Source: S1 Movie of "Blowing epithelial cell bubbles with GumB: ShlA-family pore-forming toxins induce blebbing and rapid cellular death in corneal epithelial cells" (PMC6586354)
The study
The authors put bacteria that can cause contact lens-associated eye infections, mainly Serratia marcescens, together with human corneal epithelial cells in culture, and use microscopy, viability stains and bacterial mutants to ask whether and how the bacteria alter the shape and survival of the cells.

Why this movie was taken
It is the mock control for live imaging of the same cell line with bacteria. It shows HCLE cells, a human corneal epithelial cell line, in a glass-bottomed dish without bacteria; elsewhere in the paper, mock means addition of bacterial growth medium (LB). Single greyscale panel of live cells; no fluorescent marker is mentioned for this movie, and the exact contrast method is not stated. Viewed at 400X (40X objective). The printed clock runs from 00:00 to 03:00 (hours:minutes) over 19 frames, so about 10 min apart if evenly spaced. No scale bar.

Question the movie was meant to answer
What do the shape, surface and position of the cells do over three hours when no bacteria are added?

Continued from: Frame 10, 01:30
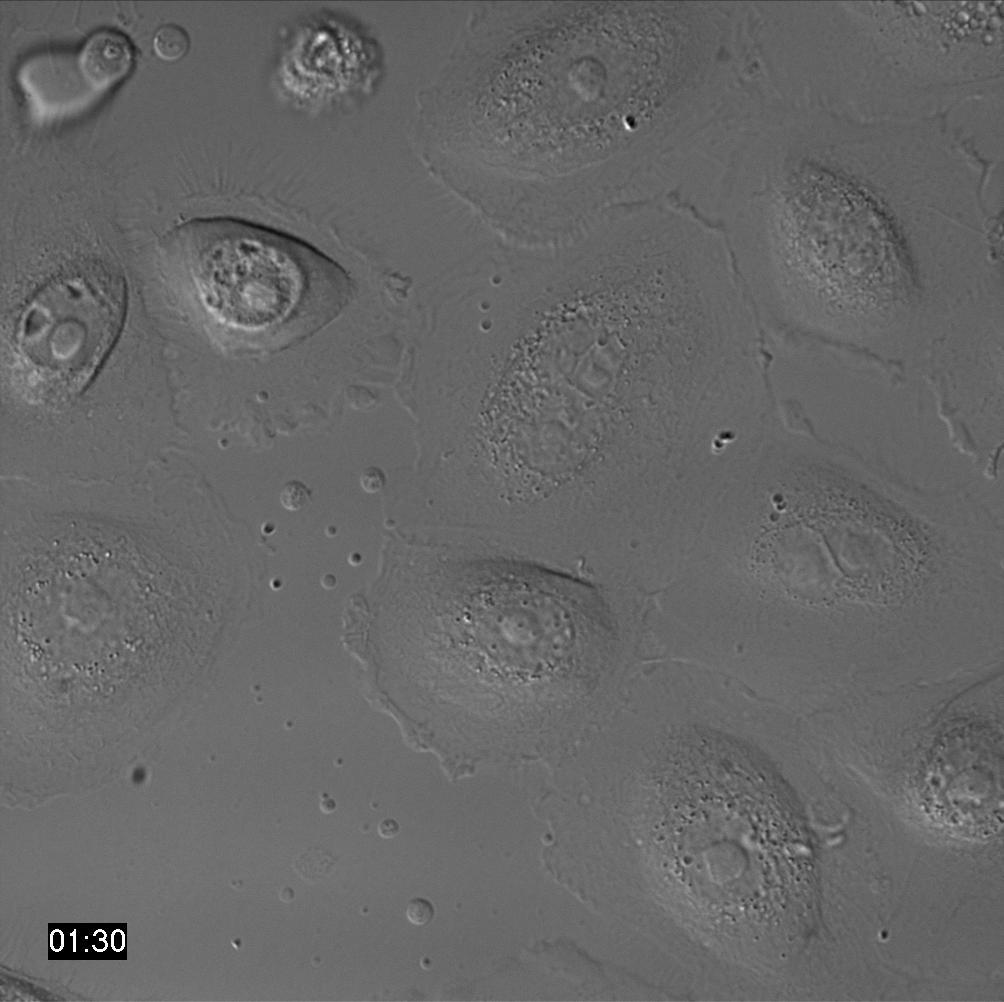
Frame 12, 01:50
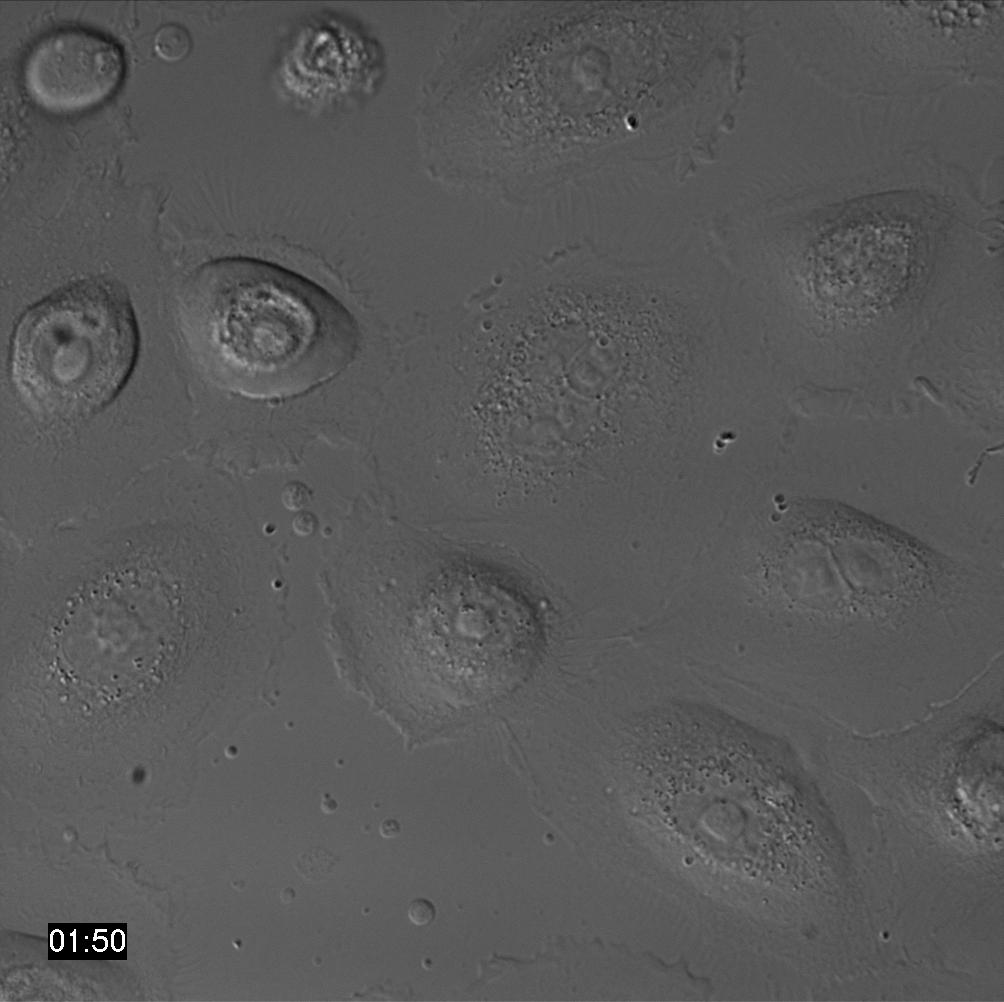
Several HCLE cells now crawl clearly, showing that uninfected cells move without rounding off the glass. The lower central cell polarises most: over 20 minutes its nucleus moves left by more than its nucleolus width, its ruffled front advances, and its rear rounds up with fine lines trailing behind, probably retraction fibres. Its front seems to push a rounded particle leftward in two steps, while neighbouring fixed particles stay put.

The upper left cell keeps moving down, its body catching up with its front. The small particle reaches the body's lower border and is then carried forward with it, which supports retrograde flow. The lower left cell's nucleus and right margin also shift rightward.

Elsewhere retraction dominates. The top cell loses its broad lower margin and the central cell its upper right lamella, while the upper right cell contracts to a near-round body and then partly re-spreads. The paired nuclear profiles in the right-hand cell persist, so it is probably binucleate. The vesicle chain has become one smooth oval, through fusion or tilting, but no spread cell clearly blebs.

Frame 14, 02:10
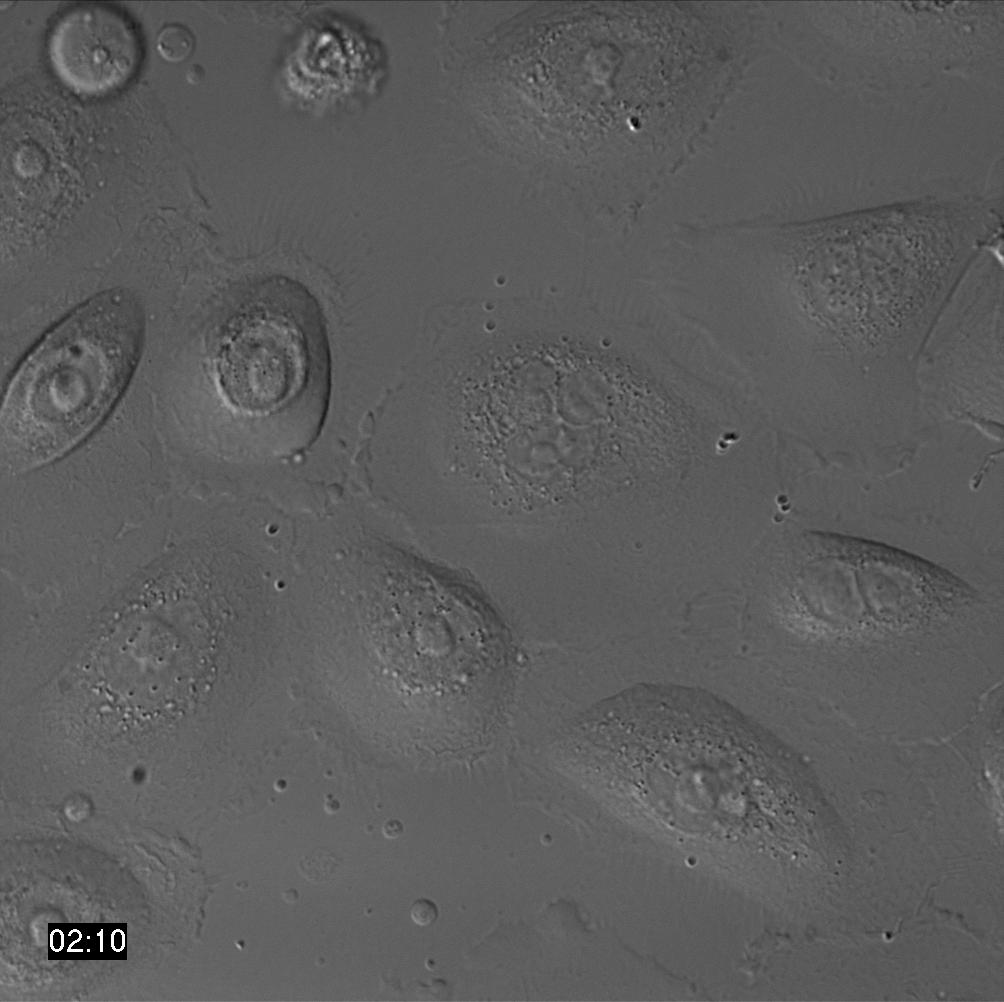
The HCLE cells crawl toward and past one another, and protrusion quietens where two fronts meet. The lower central cell's nucleus keeps moving left while the lower left cell's moves right. Their margins converge on two particles that stay put, and by 02:10 the lower central cell's ruffled front is no longer distinct there. This may be contact inhibition of locomotion, in which Rac1 activity falls and ruffling stops where cells touch (PMC4761371), although one lamella may simply have slid over the other.

The upper left cell keeps moving down, but its steep border swings from top to right as the left side flattens, so the side under most tension is changing even though its direction has not. The left-edge cell narrows into a slanted spindle, two cells crawl farther in from the left side, and the binucleate cell pulls away from fixed particles.

The central cell now shows three adjoining nuclear profiles, so it is probably multinucleate or has a lobed nucleus. The lower central cell still carries its tiny vesicles at the rear, but no spread cell clearly blebs or rounds off.

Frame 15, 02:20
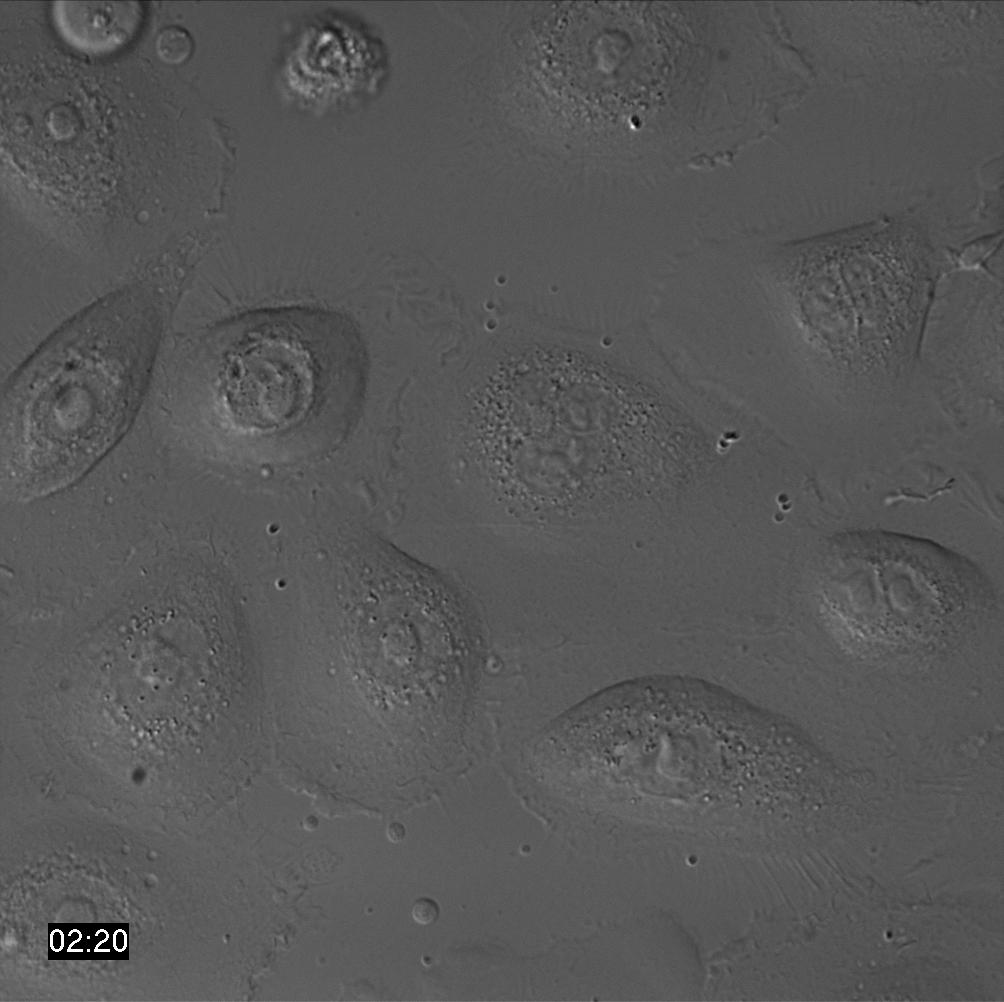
The HCLE cells keep crawling and redirecting their protrusion, with no loss of adhesion. The lower central cell still shifts its nucleus left and down, but fresh ruffles now run along its free lower margin, while the side touching its neighbour stays quiet. This fits contact inhibition. It is not decisive: that margin had already ruffled at 02:00, and the two cells stay side by side instead of separating, which a stable adhesive contact would also explain.

The lower right cell and the cell entering at upper left move fastest, each nucleus advancing by more than a nucleolus width past fixed particles. The lower right cell's left margin ruffles and fine lines trail from the opposite side, probably retraction fibres. The binucleate cell moves farther right, while the upper right cell pulls in its long left extension.

The upper left cell's steep border returns to the top, and ruffled lamella spreads on its right as its nucleus begins to shift that way. The left-edge spindle tapers into a granular tip while its nucleus shifts away, so this is probably a trailing tail.

A tiny vesicle still follows the lower central cell's rear, but no spread cell shows widespread blebbing.

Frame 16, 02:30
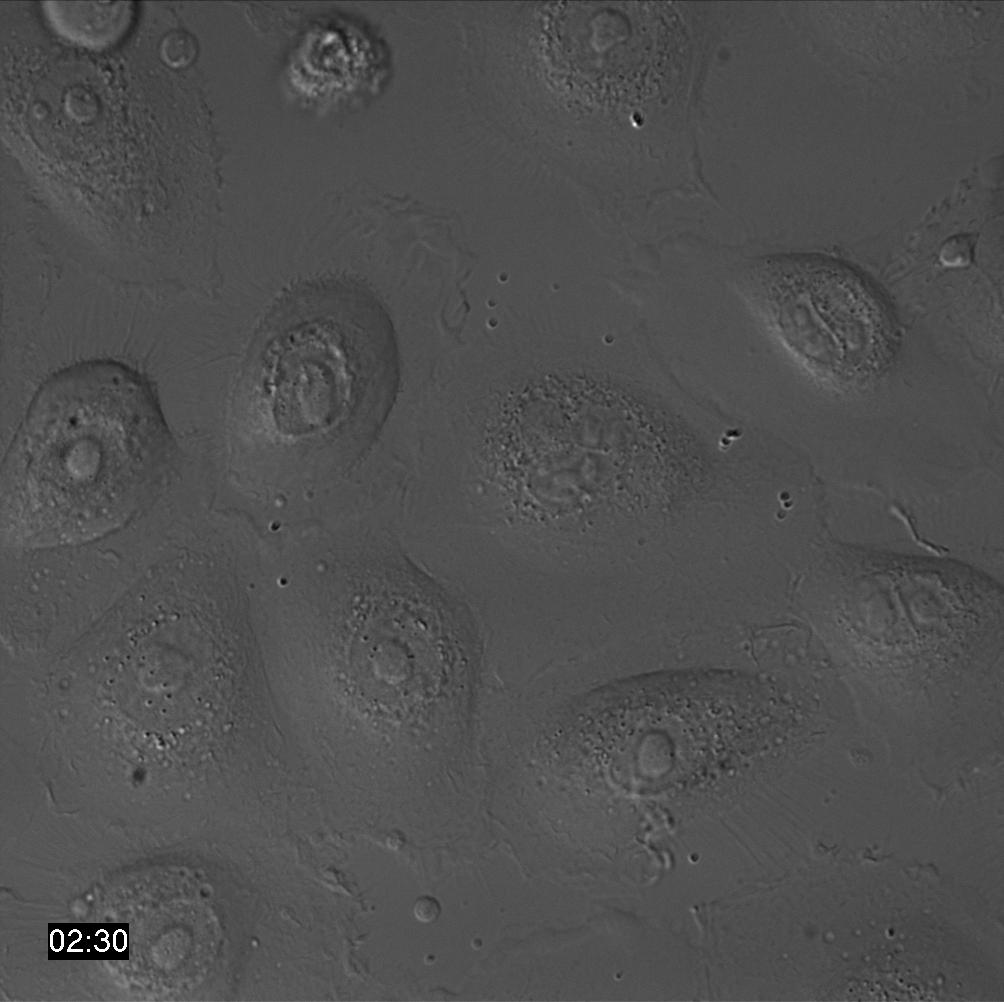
Rear retraction now dominates: several HCLE cells release old attachments and move their bodies forward. The left-edge cell's granular tip is gone, its spindle has rounded into a steep upper border, and its nucleus has moved down, past fixed particles, by more than a nucleolus width. Fine lines fan from the retracted end. This supports a trailing tail, probably freed as adhesions gave way under myosin tension.

The upper left cell moves right by about a nucleolus width, toward its ruffles, widening the gap between them, and short spikes edge its steep upper border. The lower left corner cell moves farthest, nucleus and ruffled front both advancing right. The lower central cell's nucleus descends toward its new ruffles, as expected if protrusion there set its direction; the tiny vesicle at its rear is no longer visible.

The upper right cell pulls in its right corner and becomes a compact oval, with a sharp border between two nuclear profiles. Curled membrane lies below the lower right cell's nucleus, much like the folds seen over this cell since 00:30, so it is probably a recurring ruffle or attached remains, though vesicles are possible. No widespread blebbing appears.

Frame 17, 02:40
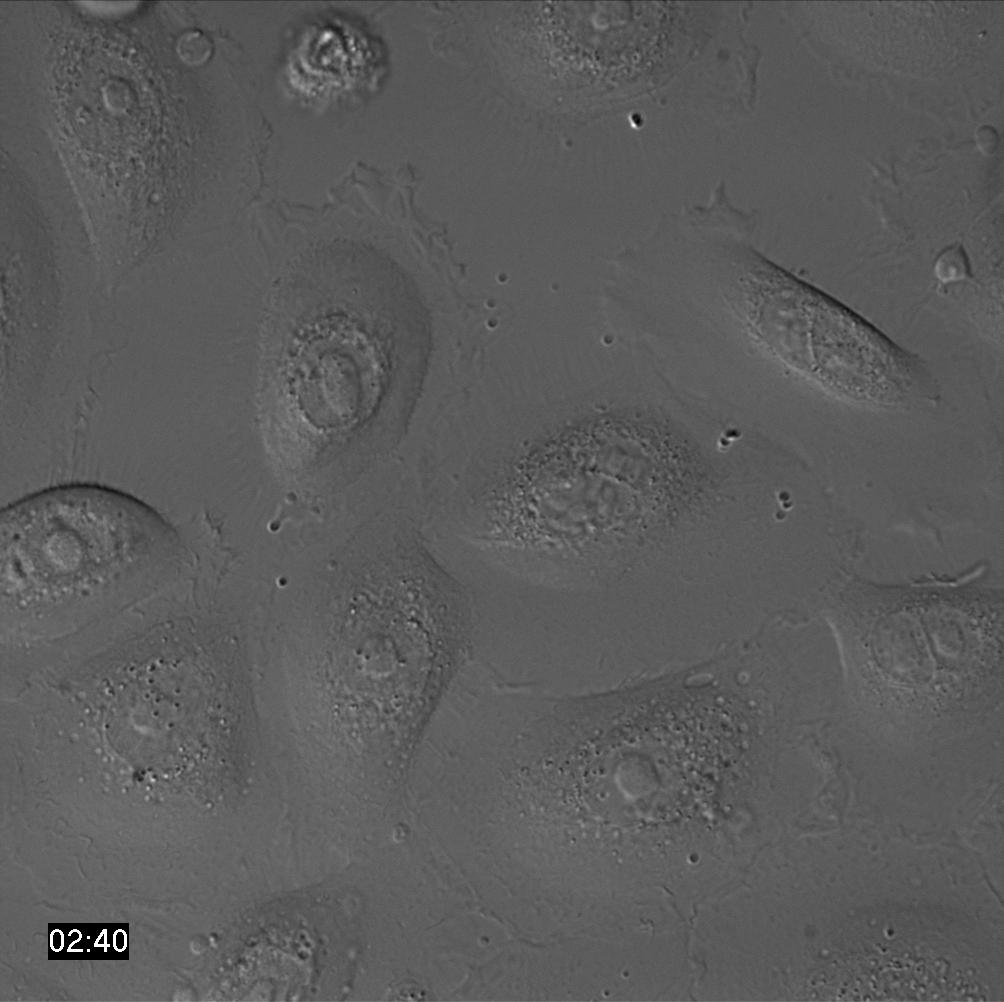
The HCLE cells crawl faster and several redirect, while substrate particles stay put, so the bodies themselves are moving. The lower left corner cell travels farthest, its nucleus advancing right by about three nucleolus widths. The left-edge cell's nucleus moves more than two such widths, mostly down, its rear drawn into a tense arc with fine lines behind, as expected once its tail had released.

The lower left cell shifts down by about two nucleolus widths, away from the approaching left-edge cell and into space the corner cell is leaving. Contact inhibition could explain this, but so could a push or the newly freed space.

The upper left cell's earlier front below tapers to a point, while broad scalloped ruffles extend past its former steep upper border. Its front and rear appear to be switching, probably as Rac activity relocates. The upper right cell stretches into a spindle behind a small ruffled front.

The lower right cell flattens, and the curled membrane is no longer below its nucleus; because similar folds have come and gone on this cell, it is a shifting feature, not lasting damage. The lower central cell stops descending, so its new ruffles did not steer it for long. No spread cell clearly blebs or rounds off the glass.

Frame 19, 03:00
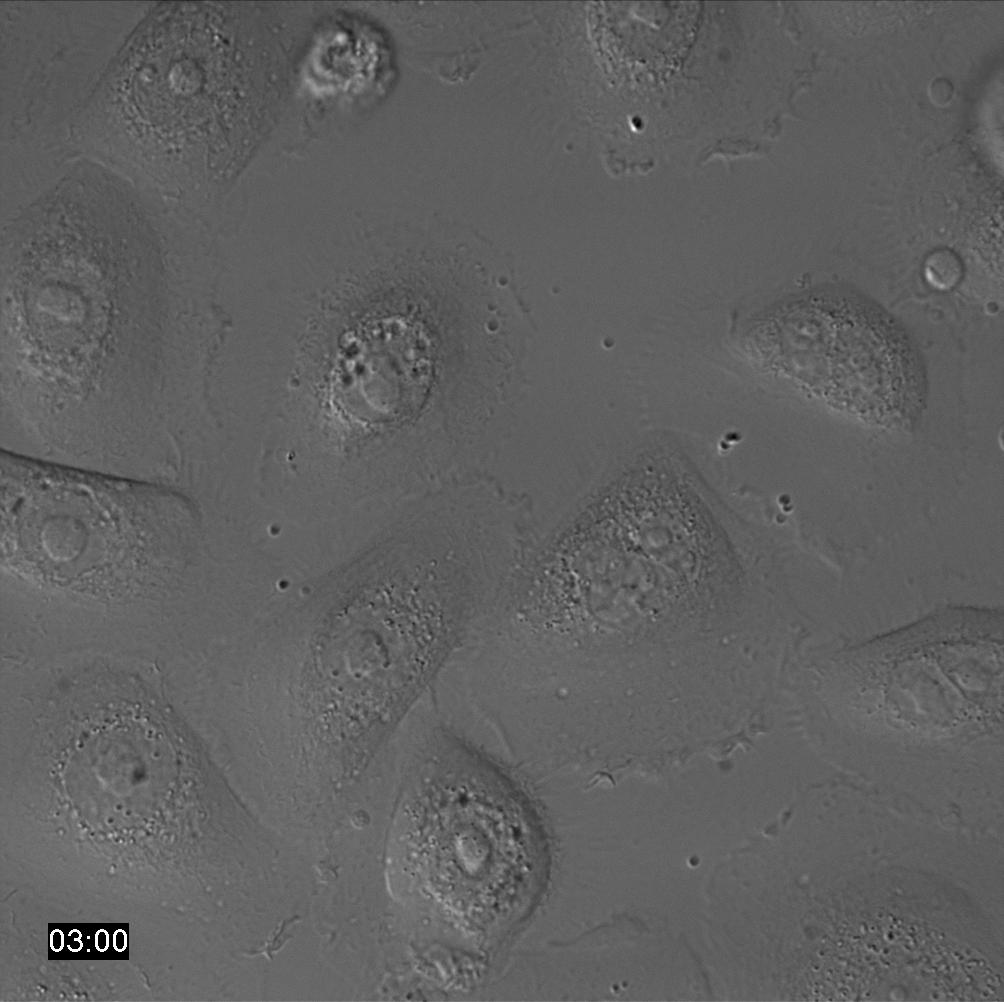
The HCLE cells end three hours attached, motile and without widespread blebbing. The lower right cell moves most: its thick body compacts within ten minutes and travels left and down, its nucleus covering about five nucleolus widths by 03:00. Short lines fringe its steep right border, probably retraction fibres left as myosin pulls in the rear. The central cell follows into the vacated space, its nuclei descending behind a broad, ruffled lamella, as if losing a neighbour freed it to protrude.

The upper left cell loses its tapered lower tail after briefly stretching a strand to a fixed particle, and its body shifts right, supporting the front-rear switch. Large vesicles crowd its nucleus again, as a collar of them did early on, so they may be lysosomes as well as macropinosomes taken in by ruffling. The left-edge cell stops descending, and the lower left corner cell withdraws from view.

The folded cluster below the lower right cell could be another of its recurring ruffles, attached remains or small blebs. The small sphere near the right edge has rounded up from a knob on a neighbouring cell's margin, so it may be a bleb or attached debris. Isolated blebs therefore cannot be excluded.

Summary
Uninfected HCLE cells stay attached while coupling two processes: thin ruffled lamellae protrude, probably by actin assembly, and thick rears retract, probably by actomyosin contraction. From 00:00 to 00:50 the cells mostly reshaped in place. Margins extended, folded and withdrew within about ten minutes, and bodies switched between spread and compact forms, while most of their displacement was stage drift, largest in the first 20 minutes. A typical nucleus then moved only about a quarter of a nucleolus width in ten minutes.

From about 01:20 individual cells clearly crawled past fixed particles. The typical step rose to about half a nucleolus width by 01:30 to 01:50 and about one after 02:20. The left-edge cell moved into view, then the upper left cell (01:30) and the lower central cell (01:50) polarised, with ruffled fronts and fine lines behind steep rears. By 02:10 protrusion had quietened where two fronts met, and by 02:20 ruffles lay along a free margin. By 02:30 the left-edge cell's tapered tail had released and its body shortened. By 02:40 the upper left cell was apparently exchanging front and rear. At 03:00 the lower right cell had travelled farthest, and the central cell had moved toward the space it left.

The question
Without bacteria, the cells change shape repeatedly and reversibly, keep largely smooth surfaces apart from ruffles, and move, increasingly after 01:20. None of the spread cells that stayed in view rounded up and detached, and widespread blebbing never appeared; comparing 00:00, 01:30, 02:20 and 03:00 shows this best. In the paper's companion movie with wild-type S. marcescens, by contrast, smooth swellings, many as large as nuclei or larger, surround many cells by about 00:50. The small rounded cell and the vesicle cluster were already present at 00:00.

The movie answers the question clearly for this field, but only partly as a general baseline: it follows about a dozen cells, some of which leave or enter. Isolated blebs cannot be excluded. Two small smooth swellings at the right margin at 00:00 became folds by 00:20, curled membrane recurred on the lower right cell from 00:30 to 03:00, and a knob near the right edge rounded up after 02:20. The tiny vesicles on the lower central cell were there from the start. Survival is inferred from attachment and movement, without a viability stain.

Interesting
Several cells appear binucleate or multinucleate. The right-hand cell has two nuclei from 00:00 that come to adjoin by 00:50, the upper right cell shows paired profiles, and the central cell has about three. This could reflect failed cytokinesis or cell fusion. I am fairly confident for the right-hand cell, less for the other two, where a folded or lobed nucleus is possible. DNA, lamin and membrane stains would settle it; longer lineage imaging would show the origin.

Crawling becomes obvious only after about an hour and keeps rising. Cells may be recovering from handling or warming, and the early stage drift suggests the dish was still settling, but chance in a small sample is possible. I am fairly sure of the change, unsure of its cause. Tracking many cells relative to fixed particles, with and without pre-equilibration, would test it.

Contacts and vacated space may steer protrusion, as at 02:10 to 02:20 and 03:00. This fits contact inhibition of locomotion, in which Rac1 falls at the contact and rises at the free edge before the cells separate (PMC4761371). However, the touching pair stayed side by side, and in neural crest, cells with E-cadherin stay in contact after colliding (PMC4552721), so stable adhesion, overlap or coincidence remains possible and confidence is low. A Rac biosensor, cadherin imaging, collision statistics, and removal of single neighbours by laser could test it.

